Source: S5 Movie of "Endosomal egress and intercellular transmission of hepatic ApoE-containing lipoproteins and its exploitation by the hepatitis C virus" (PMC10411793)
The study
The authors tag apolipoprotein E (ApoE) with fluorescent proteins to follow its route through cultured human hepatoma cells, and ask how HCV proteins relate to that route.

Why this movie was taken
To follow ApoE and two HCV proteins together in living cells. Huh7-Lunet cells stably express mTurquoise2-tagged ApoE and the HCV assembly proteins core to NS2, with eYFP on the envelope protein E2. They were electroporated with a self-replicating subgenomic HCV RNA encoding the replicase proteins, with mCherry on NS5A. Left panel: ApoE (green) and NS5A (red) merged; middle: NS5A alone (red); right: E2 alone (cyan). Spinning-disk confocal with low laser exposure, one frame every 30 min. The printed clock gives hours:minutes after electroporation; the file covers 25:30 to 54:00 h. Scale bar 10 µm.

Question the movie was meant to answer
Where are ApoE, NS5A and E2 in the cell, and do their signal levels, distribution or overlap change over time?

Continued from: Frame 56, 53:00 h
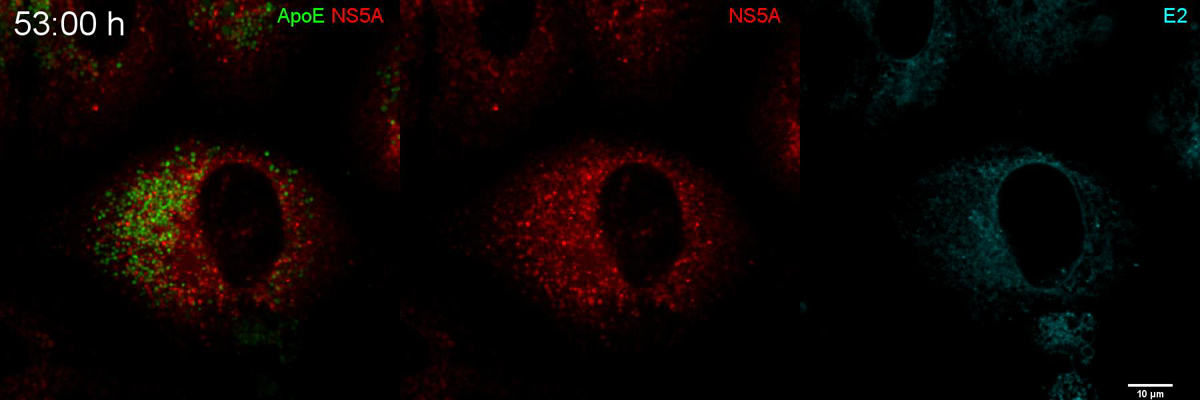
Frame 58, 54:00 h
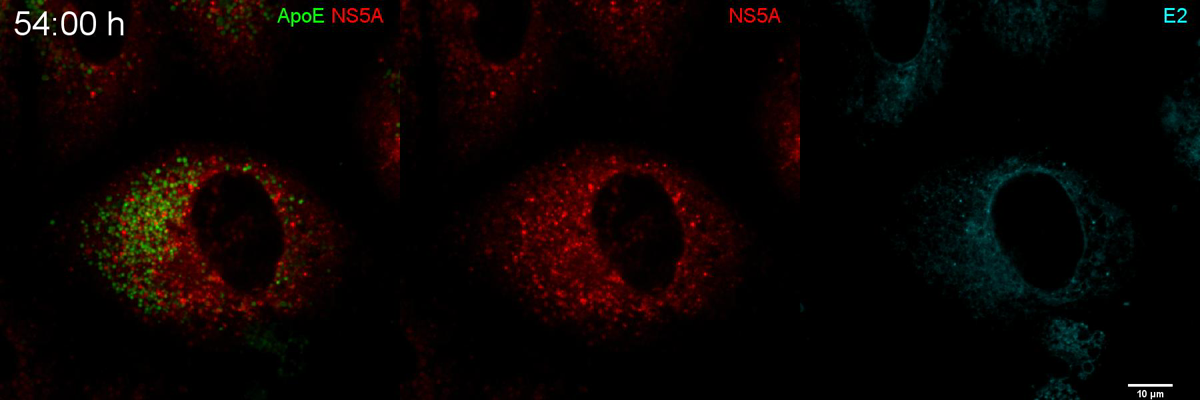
The viral and lipoprotein compartments settle into a steady arrangement in this last hour rather than changing course. NS5A stays roughly level, consistent with the plateau suggested at 53:00 h. Its haze fills the ER wedge below the ApoE patch, and foci brighten slightly along both nuclear flanks by 54:00 h, probably through local clustering or focus.

ApoE carriers remain discrete and crowded on one side, spreading back into a broad arc as the nucleus leans further and the tapered end becomes blunter. NS5A foci lie between many carriers, but clear overlap still involves a minority, no more than crowding would give.

E2 stays reticular and somewhat dim, yet by 54:00 h one small dot beyond the upper nuclear rim coincides with an NS5A focus, so E2 recruitment has not ended. Across the movie, NS5A accumulates without a matching E2 rise, while ApoE stays vesicular. The frames support selective E2–NS5A sharing that lasts hours at some sites, but crowding and 30-min sampling leave three-way contact with ApoE unproven.

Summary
Huh7-Lunet cells package ApoE into secretory and endosomal carriers, while HCV E2 is held in the ER and NS5A builds on the cytosolic face of ER-derived membranes. ApoE and E2 were present from the start; NS5A had to come from the electroporated replicon. At 25:30 h NS5A was a faint haze. It first gathered in a perinuclear crescent (29:30–32:30 h), spread as foci into ApoE-rich cytoplasm (33:30–35:00 h), then filled much of the cytoplasm by 42:30–49:30 h. Its displayed perinuclear signal rose about 16-fold to 50:00 h and then levelled off, consistent with replicon expression nearing a plateau. Neighbours switched on at different times.

E2 stayed reticular and dimmed by about 40%, mostly between 36:30 and 41:00 h and in neighbours too, through bleaching, focus or real loss. A small pool formed dots at NS5A foci from about 28:00 h; single dots lasted up to 5–7 h (40:00–47:00, 47:00–52:00 h). ApoE remained in discrete carriers, packed into a band, then an arc and finally a looser patch. Its total in-plane signal rose to about 35:00–37:00 h and then declined, not following NS5A. The nucleus shuttled before 31:30 h, advanced until about 35:00 h, then the cell rounded, moved back toward its upper neighbours after 47:30 h and repolarized. NS5A foci increasingly lay among the carriers.

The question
The movie answers this partly. It is clear on location: ApoE in clustered vesicles, NS5A in cytoplasmic haze and foci, E2 in ER and nuclear envelope (25:30, 42:30 h). It is also clear that NS5A rises strongly without a matching E2 rise (25:30 versus 49:30 h), with little further change by 54:00 h. Selective E2–NS5A overlap is well supported: 80–95% of bright E2 dots sit at an NS5A focus, against about 10–33% of nearby positions. ApoE–NS5A overlap also becomes more frequent, from about 2% of vesicles to roughly a third when weak foci count (49:30, 54:00 h), but nearby positions give as much, so this wide-field view cannot separate association from crowding. In the companion close-up at 48 h, about 30–47% of ApoE vesicles meet an NS5A focus against 11–15% by chance, so real ApoE–NS5A foci probably exist but are hidden by packing here. Three-way association remains unresolved: crowding, single planes, 30-min gaps and essentially one well-followed cell limit the conclusion.

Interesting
1. ApoE carriers stay grouped on one side of the nucleus as the cell migrates, rounds and turns its nucleus (32:30–49:30 h). A microtubule or Golgi-linked anchor may hold them. I am confident of the grouping, unsure of the cause. Test: label Golgi, centrosome and late endosomes, then apply nocodazole or dynein inhibition.

2. E2 forms an NS5A-poor body at the lower nuclear rim (47:30–52:30 h), a rounded patch filling an ApoE-free gap in the arc (about 44:00–51:30 h), and rings in a nearby NS5A-poor cell. These could be misfolded-protein inclusions, swollen ER or degradative compartments. Confidence is moderate for the structures, low for their identity. Test: ER-chaperone, LC3 and LAMP1 labelling, correlative electron microscopy, and proteasome or lysosome inhibition.

3. NS5A starts about twice as strong at the ApoE-poor end of the nucleus and later becomes stronger in the ApoE zone (29:30–35:00 h). Carriers may initially exclude viral membranes, or some ER regions may favour early replication. Confidence is low, from one cell. Test: many-cell 3D imaging with ER and double-stranded-RNA markers, with and without ApoE knockdown.

